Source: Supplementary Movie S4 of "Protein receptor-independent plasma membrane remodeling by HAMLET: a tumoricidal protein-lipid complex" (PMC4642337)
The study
HAMLET is a complex of partially unfolded human alpha-lactalbumin and oleic acid that kills tumour cells. The authors ask how it acts on membranes, using cell-free giant unilamellar vesicles (GUVs), tumour cells and healthy cells.

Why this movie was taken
It belongs to the experiments in which single components of HAMLET are given to GUVs in place of the whole complex. Here the component is the fatty acid, oleic acid or its salt sodium oleate (175 µM in the methods); the text cites Movies S3 and S4 together for these, and by order S4 is probably sodium oleate, but this is not stated. There are no cells or proteins. The GUVs should be POPC with 1-2 mol% of the lipid dye Rho-DOPE (red, marks the membrane), filled with 300 mM sucrose. Single panel, spinning disk confocal fluorescence. The printed clock runs from 00:00:00 to 00:08:16, about 1 s per distinct frame. The scale bar length is not given.

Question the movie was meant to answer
Does the fatty acid component alone change the shape or membrane organisation of the vesicles, and if so, how and when?

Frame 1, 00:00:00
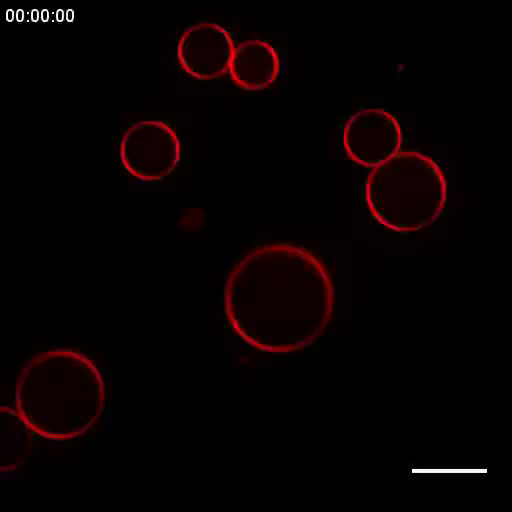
Each giant vesicle here is a closed POPC bilayer around sucrose solution, with no proteins, cytoskeleton or metabolism, so its shape depends only on membrane area, enclosed volume, bending stiffness and any imbalance between the two leaflets. POPC is fluid at room temperature, so lipids diffuse freely within each leaflet but phospholipids rarely flip between leaflets. Rho-DOPE reports where the membrane is.

The experiment asks whether oleate, without alpha-lactalbumin, can remodel this membrane. In other work, single-chain fatty acids enter the outer leaflet within seconds, and their protonated form crosses to the inner one. The added area could loosen the vesicle, and a leaflet imbalance could drive budding or tubulation; enough oleate could also make the bilayer leak or break it down.

At this moment the vesicles look intact and unperturbed. Their cross-sections are smooth and nearly circular, with no visible undulations, so they have little spare area at this resolution and are probably under mild tension. The lumens lack bright inner membrane, buds or tubes, and each rim is continuous, with modest brightness variation that is probably optical rather than lipid domains. Several vesicles touch with little flattening, suggesting weak adhesion at most. Nothing yet shows that fatty acid has reached them.

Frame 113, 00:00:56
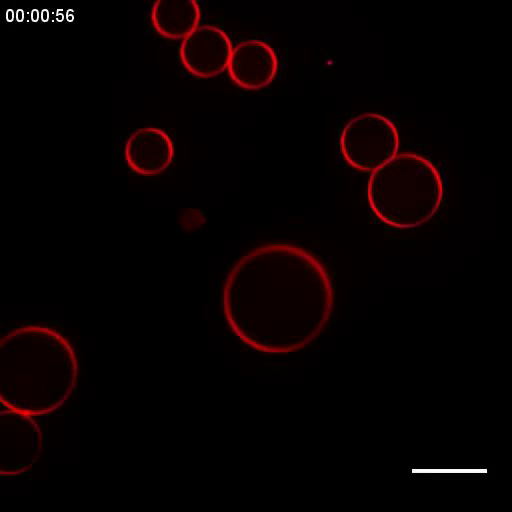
Some vesicles may now be losing membrane, while others of similar size hold steady. The isolated vesicle stays round, but its section narrows steadily by about a fifth. The larger member of the right-hand pair and one member of the upper chain narrow by less than a tenth, whereas the largest vesicle and several others barely change.

If this is true shrinkage, the isolated vesicle has lost nearly two-fifths of its area and half its volume. Oleate insertion alone should add area, so lipid would have to leave as unresolved small vesicles or mixed micelles while the lumen leaks. The uneven response argues against one shared focus shift. The narrowing vesicles do not drift sideways while several neighbours do, so they probably rest on or stick to the glass; flattening there is another way to shrink a section.

No attached tubes, persistent buds or internal membranes appear. Small labelled particles drift past, but their origin is unclear. A vesicle joins the upper pair and the lower-left pair shifts together, probably through fluid flow and weak adhesion, without visible fusion.

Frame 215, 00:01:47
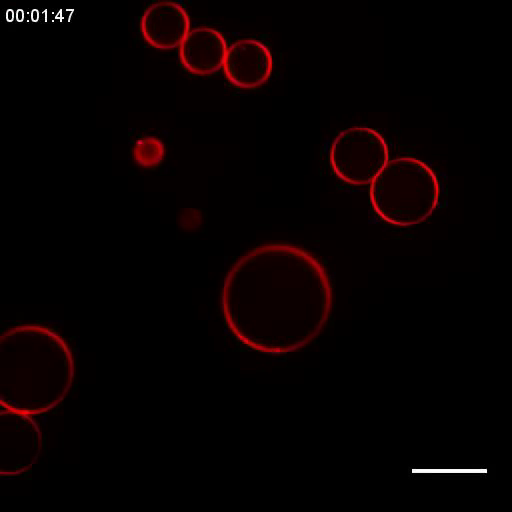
Individual vesicles probably go on losing membrane and volume without deforming. The best evidence is the larger member of the right-hand pair: its section narrows by another 8% or so while its rim stays thin and sharp, as expected near the equator. If so, about 15% of its area and over a fifth of its volume have gone. Its partner keeps its size and stays in contact. The middle vesicle of the upper chain narrows similarly; the largest barely changes.

The isolated vesicle's section narrows by a further half, but its rim blurs and its lumen fills with Rho-DOPE signal, suggesting the fixed plane now cuts near its cap. A vesicle shrinking on the chamber floor would do this. It has not shifted sideways at all, so an attached vesicle losing height, by shrinking or by flattening onto the glass, is likelier than a free one sinking. Its section therefore overstates any loss.

Small labelled spots appear briefly on or near several vesicles, including one at this rim now. They could be expelled lipid, but no release is visible, and no tubes or lasting buds form.

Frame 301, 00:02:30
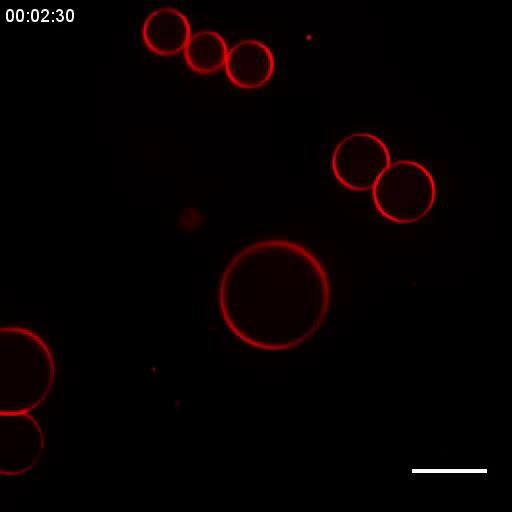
Some vesicles probably keep losing membrane and contents together, since area loss alone would raise tension and volume loss alone would leave slack membrane. The larger member of the right-hand pair narrows gradually by another 9% or so, with its rim still round and sharp. If its equator is still in view, that is a further sixth of its area and about a quarter of its volume. It stays fixed in place, so it is probably attached to the glass; its partner stays the same size and shifts slightly around it, keeping contact. The middle chain vesicle narrows similarly, while its neighbours and the largest vesicle barely change.

The isolated vesicle does not visibly burst: its section contracts to a small disc, then fades over tens of seconds without moving. Its cap has probably dropped below the focal plane through shrinking or flattening; complete dissolution is not established.

The upper lower-left vesicle slides around its neighbour, still adhering without fusion. No tubes or lasting buds appear, so how lipid leaves, perhaps as mixed micelles, remains unresolved.

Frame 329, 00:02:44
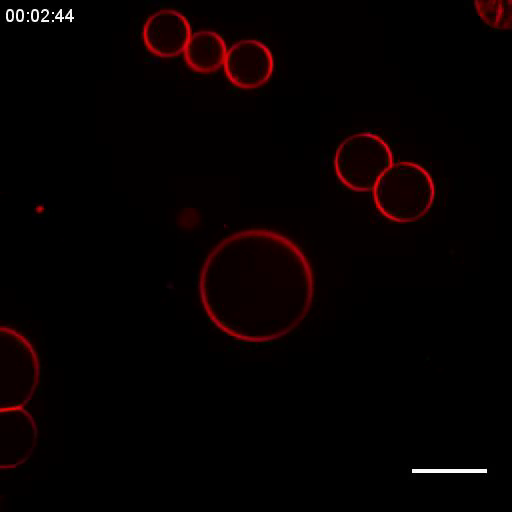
The intact vesicles remain closed, fluid bilayers, but the largest has begun to move and its round section widens steadily by about 4%. If this is true growth, its area has risen about 8% and its volume about 12%; inserted oleate could supply the area, but water would also have to enter. It drifts sideways at the same time and its rim is partly blurred, so vertical movement bringing its equator closer to the plane is a simpler explanation.

A different object drifts into the upper right corner, its section crossed by bright Rho-DOPE strands. These are probably folded, tubular or nested membrane, but it arrives already formed, so oleate need not have caused it.

The larger member of the right-hand pair narrows only slightly, and the lower-left vesicles move together, joined across a flat, bright double-membrane contact. Labelled particles touch the largest vesicle's rim briefly, without visible release or fusion. A faint disc between the largest vesicle and the place where the isolated one faded has been there, unmoving, since the start; it is probably the cap of another attached vesicle below the plane.

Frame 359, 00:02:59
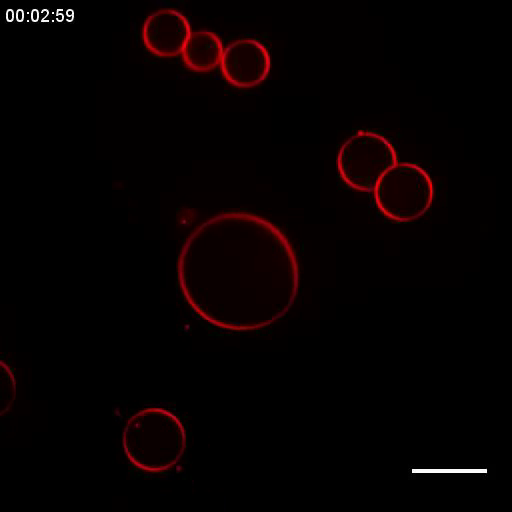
The largest vesicle has slack membrane and is being drawn out. Its section widens steadily by about another 5% and becomes slightly oval, with the rim still continuous. A sphere moving through focus would keep a circular section, so focus alone does not explain this. Its long axis lies along its line of drift and points back to where it had rested, so fluid drag against an attachment there is the likeliest cause. Growth would not require water entry: at constant volume, an originally spherical vesicle could flatten enough to widen its midsection by this much with under 1% extra area. Inserted oleate could easily supply that, but so could area hidden in undulations.

The larger member of the right-hand pair narrows by about 4%, nearly matching its partner, so responses still differ between neighbours. A labelled spot slides slowly along the partner's rim, as spots there have done several times before. It is probably a particle or small bud attached to the fluid membrane; no neck is resolved.

The lower-left pair drifts out of view, and a round vesicle arrives with labelled particles around it and one apparently inside. Their origin predates its arrival.

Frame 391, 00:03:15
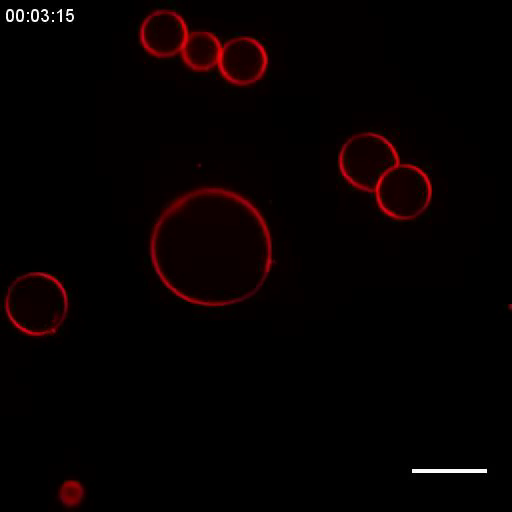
The large vesicle's change in shape has largely paused: its section widens by only about 1% and stays slightly oval as it drifts, so nothing suggests continuing rapid area gain. As it moves, its upper-left rim reaches the faint disc that has lain there since the start. The disc does not shine through the lumen as the vesicle passes but remains as a diffuse Rho-DOPE patch at the rim, so it is probably pushed aside and pressed against the larger vesicle; adhesion is possible, but fusion is not shown.

Loss remains selective. The formerly larger member of the right-hand pair narrows by another 5% or so and is now smaller than its partner, yet its rim stays sharp and the contact holds. If this is true shrinkage, about a tenth of its area and 14% of its volume have gone. The partner's spot slides on around the rim and dims by about 00:03:04. Spots have come and gone on this rim since the first seconds, so an attached particle turning in and out of the plane is likelier than a series of passers-by.

The recently arrived vesicle keeps its size while labelled particles travel with it. Signal now lies just inside its rim, but neither uptake nor inward budding is resolved.

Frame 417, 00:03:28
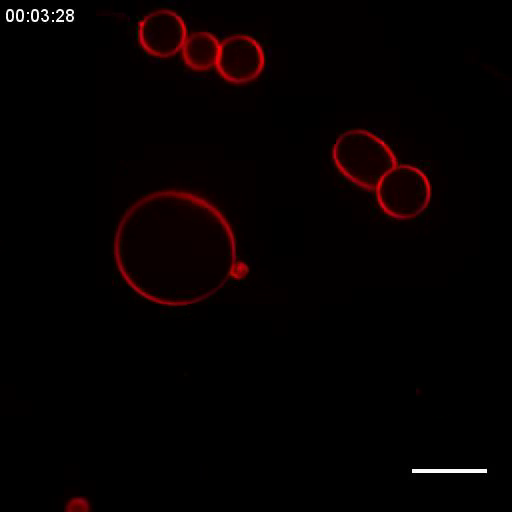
Two vesicles are now drawn out at the same time, so a pull, probably fluid drag against attachments, is acting on slack membrane. In the right-hand pair, the vesicle that had held its size stretches steadily from round to clearly oval, about 1.4 times longer than wide, pointing toward its fixed neighbour. Focus cannot make a sphere oval. If elongated symmetrically, it needs about 2% excess area for its volume, which undulations could have held or inserted oleate could have added. The contact persists while the neighbour stays round and narrows slightly.

The largest vesicle, still drifting, also lengthens, to about 1.15 times its width, roughly in line with the place it rested at first. At the side of its rim nearest that place, a spot enlarges over about 10 s into a small rounded structure with a dimmer interior, and moves with the rim. Outer-leaflet expansion would favour such an outward bud, but an attached small vesicle turning into the plane would look the same. A single sphere this size needs only about 2% of the parent's area; no neck is resolved.

The diffuse patch slides along this rim as the vesicle passes, so the displaced disc has not fused with it.

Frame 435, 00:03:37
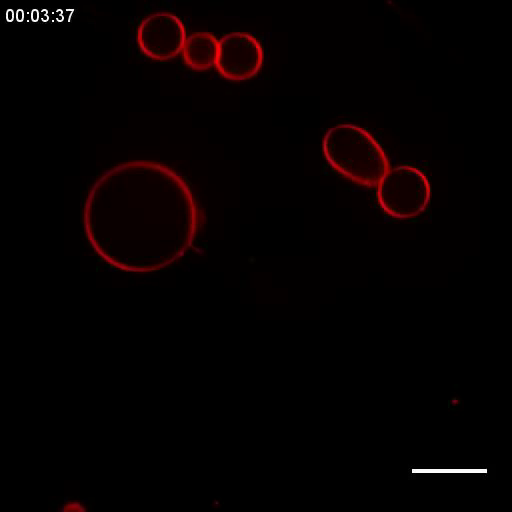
The largest vesicle now bears a thin outward tube, the first attached one I can identify here, and it is probably a tether. It emerges around 00:03:33, lengthens by 00:03:36 and points straight back toward the place where the vesicle first rested. A faint diffuse membrane patch has been left there, so the drifting vesicle has probably drawn the tube from an attachment, although a tube growing from a crowded outer leaflet could be lying in the same line. The small rounded structure leaves the plane within about 2 s, by detachment, rotation or drift, so it was no lasting in-plane bud.

The parent's section narrows steadily by about 5% and becomes nearly round again, so stretching has eased. The tube holds far too little membrane to explain this as true loss; vertical drift probably contributes.

The oval vesicle elongates to roughly 1.6 times its width while its round partner narrows slightly. Their contact shortens but holds as the oval drifts away, so drag against adhesion is probably stretching it. Stretching at constant volume still requires spare area, about 4%, held in reserve, added by oleate or freed by slow volume loss.

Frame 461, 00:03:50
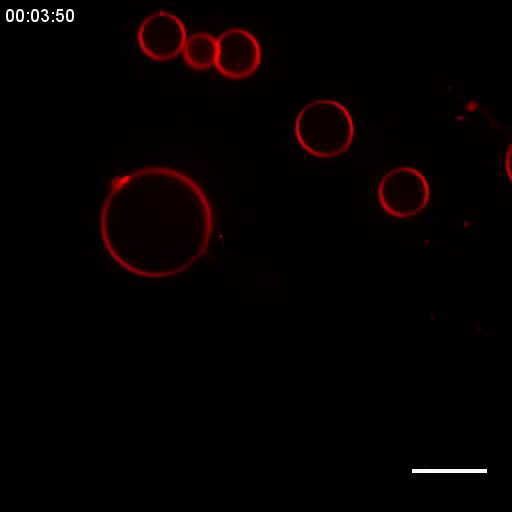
The vesicle pair loses its broad contact, and the stretched member recoils into a sphere, so adhesion to its partner was holding it oval against a pull, probably fluid drag. The contact tapers to a point by 00:03:42 and is gone by 00:03:44. The vesicle is egg-shaped just afterwards, nearly round by 00:03:48 and circular now. The partner does not move at all, so it is probably anchored to the chamber, and its section goes on narrowing by about 6%.

The recovered sphere matches the vesicle's size before stretching to within a few percent, so it probably neither leaked much nor tore. The oval's section, taken as symmetric, would have held about a quarter less volume, so it was probably tilted or cut off-centre. A pull can draw out area already stored in undulations, where it may now be hidden again; how much oleate supplied is unknown.

The largest vesicle keeps its size while its tube persists, still directed toward its first resting place, then fades to a faint trace. A small rounded vesicle appears beside its opposite rim at 00:03:46, about 20 s after the earlier one left the plane and of similar size, so it may be the same one carried around the membrane. Fusion is unproven.

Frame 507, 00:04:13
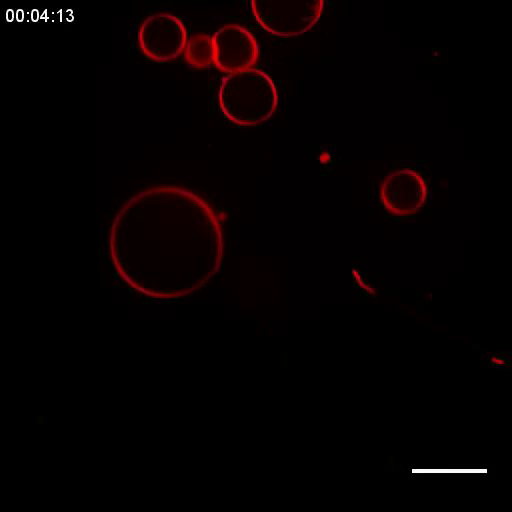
A faint Rho-DOPE thread still joins the right-hand pair around 00:03:52-00:03:58, so a thin membrane tether was drawn between them when their broad contact was lost. The thread is gone by 00:04:02, having broken, retracted or left focus. The freed vesicle drifts on and settles against the upper chain, round and without fusing.

A large new vesicle arrives drawn to a point at a bead-tipped outward tube. By 00:03:58 it is oval with no visible outside tube, and by 00:04:02 nearly round. Drag on the tube and bead could have stretched it. Bright membrane appears within its outline as it rounds up, suggesting that slack membrane may be taken inward on recoil, but true internalisation is unproven. Filaments also drift in the medium; tubular membrane is now more evident, whether pulled out by flow or favoured by oleate crowding outer leaflets.

The anchored partner's section narrows another 12% or so; the tether is probably too thin to hold that much membrane. One particle glides past without release or uptake, whereas another stays at the largest vesicle's rim, probably docked. The diffuse membrane patch at that vesicle's first resting place persists.

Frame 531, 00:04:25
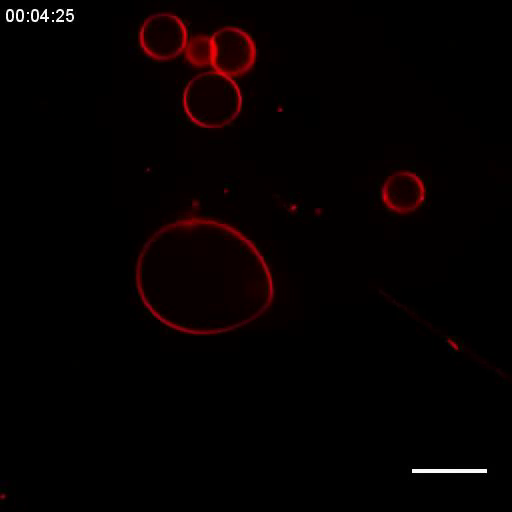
The largest vesicle is being hauled back toward the place where it first rested, and it stretches while staying closed. Its round section becomes clearly egg-shaped, mostly between 00:04:19 and 00:04:23: the side facing that place advances first, then the rest follows, leaving it about a fifth longer. A flow pull is unlikely, because nearby particles and the thread drift the opposite way. The pointed end leads toward the diffuse patch left there, so a recoiling tether, though not resolved now, is the likeliest cause. The shape needs excess area, which inserted oleate could supply, but the plane may also be nearer the equator. The patch at its upper rim, which lies where the faint disc was, stays behind as the vesicle moves.

The drifting filaments are, at least partly, stretches of one long thread: a faint Rho-DOPE line links two bright segments. It bends easily, suggesting a slack membrane tube, but its origin is unseen and it does not meet this vesicle.

The freed vesicle rolls or slides around its neighbour, round and unchanged in size, so the adhesion remains mobile. The anchored partner narrows by about 9%, still without visible release.

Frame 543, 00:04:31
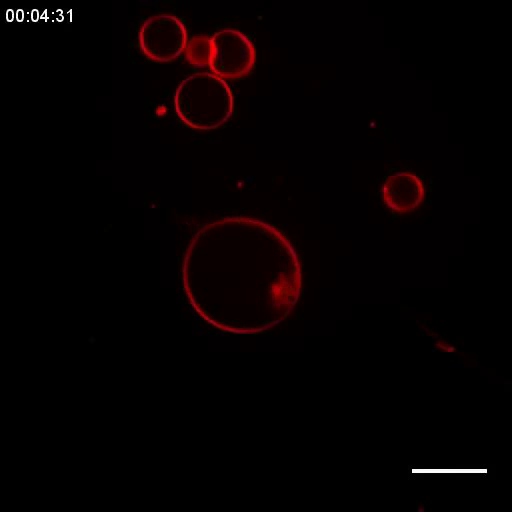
The largest vesicle relaxes from egg-shaped to nearly round as tangled membrane appears just inside its formerly pointed side. The tangle comes into view where the diffuse patch had lain outside the rim: a faint spot there at 00:04:25-00:04:27 brightens steadily into an irregular Rho-DOPE mass as the vesicle advances over it, moving much less than the vesicle does. Membrane left at the attachment site is therefore probably being overrun or drawn in. Slack released as the pull ended could also have folded inward there. The rim beside it stays continuous, so the mass looks internal or invaginated, but a neck is not resolved.

Relaxation at constant volume should widen the short axis as the long one shortens. Here the section narrows about 16% lengthwise without widening, so volume loss, vertical drift or a hidden change in depth contributes. The upper patch stays behind as the rim moves away, so the disc it came from never fused with this vesicle.

The freed vesicle rolls further, unchanged in size. A labelled particle emerges at its lower rim and moves clear, but it probably passed beneath rather than budded. The anchored partner narrows by about 5%.

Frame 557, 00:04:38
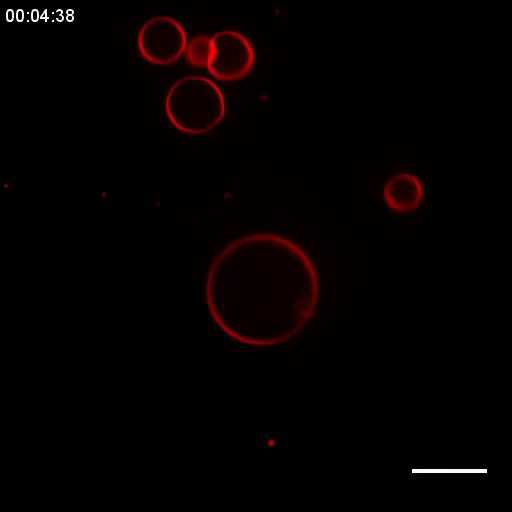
The largest vesicle finishes relaxing into a sphere and comes to rest within about a third of its radius of where it began, as expected if a tether there reeled it in. Its section loses its last ovalness by about 00:04:34, narrows by some 5%, then holds its size, so the pull has probably ended and no continuing loss is evident.

The Rho-DOPE mass becomes larger and brighter at 00:04:32, compact by 00:04:34, then fades to a faint patch. It now moves with the rim as the vesicle drifts, so it is attached to or held inside the vesicle rather than left on the floor. Its fading while the section stays constant probably means it rotated or slid out of the plane; re-spreading into the bilayer is possible but not shown. A spot on the rim nearby sits just outside the mass at 00:04:32-00:04:34 and is gone by 00:04:36, too brief to call a bud.

The freed vesicle, unchanged in size, moves off its neighbour, leaving a visible gap, so that adhesion was weak and reversible unless it persists out of plane. The anchored partner's section narrows by about another 9%, with its rim still closed.

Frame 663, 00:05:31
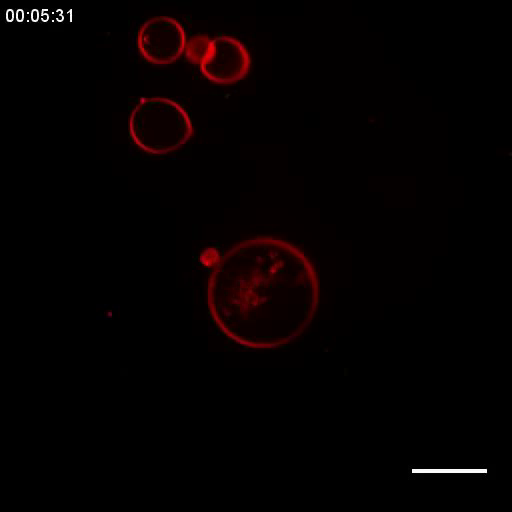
The largest vesicle carries a loose tangle of membrane in its lumen, and the tangle is probably being carried round. Strands and clumps enter the plane on one side from about 00:04:52, cross the lumen by 00:05:04, leave on the other side by 00:05:14 and re-enter on the first side from about 00:05:26, more spread out. The section hardly changes size, so the tangle moves through the plane rather than merging with the bilayer. A small vesicle shows at one rim at 00:05:05-00:05:13 and a similar one at the opposite rim now. If it is the same one, docked or budded, the outer membrane is turning too, perhaps driven by fluid passing the held vesicle.

The anchored partner shrinks in place to a filled disc by 00:05:04 and fades by about 00:05:24. If it rests on the floor it cannot sink, so shrinkage becomes more likely, though flattening onto the glass would also lower its cap.

The freed vesicle drifts on and is drawn to a lasting point, probably by an unresolved tether. At 00:05:18-00:05:25 the left chain vesicle is also pulled aside into a blurred teardrop, then springs back round; labelled clumps are first seen in its lumen just afterwards, possibly slack taken inward or structures turned into view.

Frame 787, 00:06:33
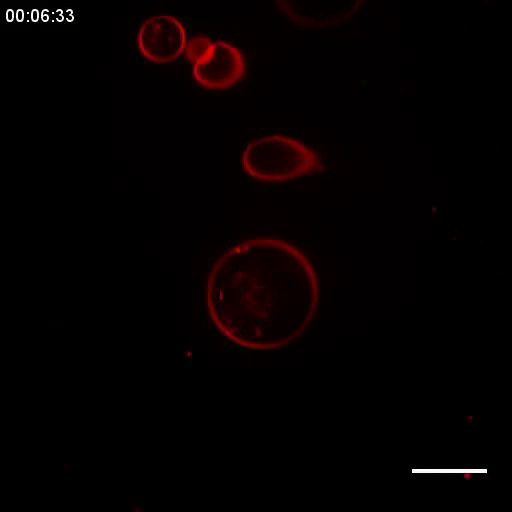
The freed vesicle is being drawn into a teardrop, probably by a membrane tether pulling from ahead: its point leads as it moves toward its old partner's site, whereas drag against a trailing attachment would put the point behind. It accelerates through the interval and goes from about 1.1 to roughly 1.6 times longer than wide, ending with a faint tail. Such a shape needs several percent spare area, which inserted oleate could supply. Its section also shrinks, suggesting leakage, but its blurring rim fits movement out of focus equally well.

The largest vesicle stays round and unchanged in size, but its membrane is probably circulating. Its luminal tangle returns about every 33 s, each time entering on the same side and crossing in the same direction. The small vesicle at its rim leaves the plane by 00:05:35 and one like it reappears at 00:06:11-00:06:19 on the opposite side, 67 s after one was last seen there; a smaller rim spot repeats at the same interval. Lasting attachment to a turning membrane fits this better than chance docking, with fluid flow the probable drive.

Labelled clumps now recur inside the left chain vesicle too, without detectable shrinkage. They could be inward tubules or buds, but no connection to the rim is visible.

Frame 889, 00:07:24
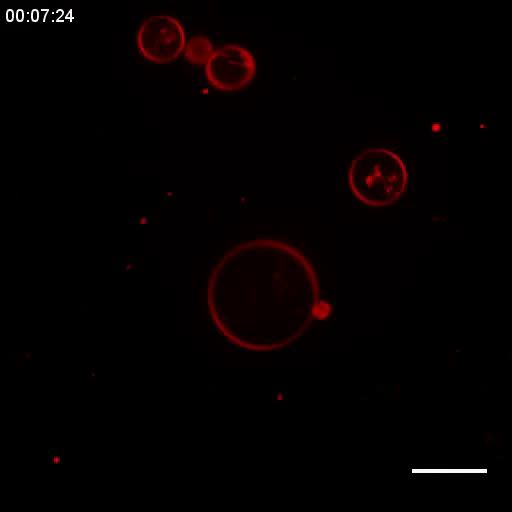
The drawn-out vesicle lets go of its teardrop shape and rounds up close to where its old partner had been anchored, so a tether has probably reeled it in. It slows sharply as its tip blunts between about 00:06:48 and 00:07:00, then relaxes to nearly round by 00:07:16. Its final section is wider than the blurred teardrop's volume would allow, so focus explains the earlier shrinkage better than leakage.

Rho-DOPE-rich clumps lie in its lumen from about 00:06:47, rearranging from a tight pair to a chain and then a looser cluster. They are present before rounding finishes, so that last stage cannot have produced them; membrane drawn back with the tether, or inward tubes and buds storing spare area, are plausible, but their formation is unseen.

The right chain vesicle shifts clear of its overlap, showing strands across its lumen. A thin rod inside the largest vesicle around 00:07:07 and 00:07:16 favours tubular internal membrane. The small vesicle at its rim shows on one side at 00:06:35-00:06:39 and on the other from about 00:07:21, keeping its roughly 68 s return, so it is the same attached vesicle carried round, docked or budded; the parent keeps its size.

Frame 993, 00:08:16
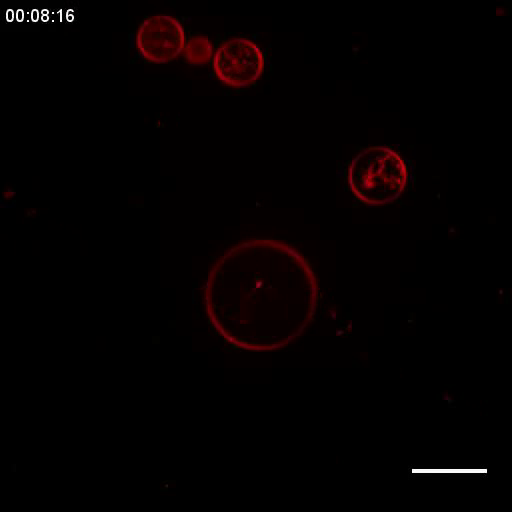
The surviving vesicles now keep spare membrane inside, while their outer bilayers stay round and closed. The freed vesicle's section keeps its size, yet its luminal clumps become bent strands by 00:07:32, a beaded arc at 00:08:08 and a branched network reaching the rim now. Such constant reshaping fits flexible inward tubes jostled by thermal motion and flow, though a neck to the rim is not resolved.

The right chain vesicle goes from a few strands to a strand-filled lumen by 00:07:33 without shrinking. More tubules may have formed, or existing ones moved into the plane as it pulled clear. Inward tubes need more than outer-leaflet crowding: oleic acid flipping to the inner leaflet, or slow volume loss, probably contributes. In other GUVs, inward nanotubes store the area freed by osmotic deflation when the leaflets differ (PMC6081385).

The largest vesicle keeps its size; its rim vesicle leaves the plane by 00:07:32 and reappears on the opposite side at 00:07:44-00:07:49, still riding the turning membrane. A curved filament passes nearby at 00:08:08.

These vesicles looked empty at the start, so remodelling without protein is evident, but without an untreated control oleate's causal role remains an inference.

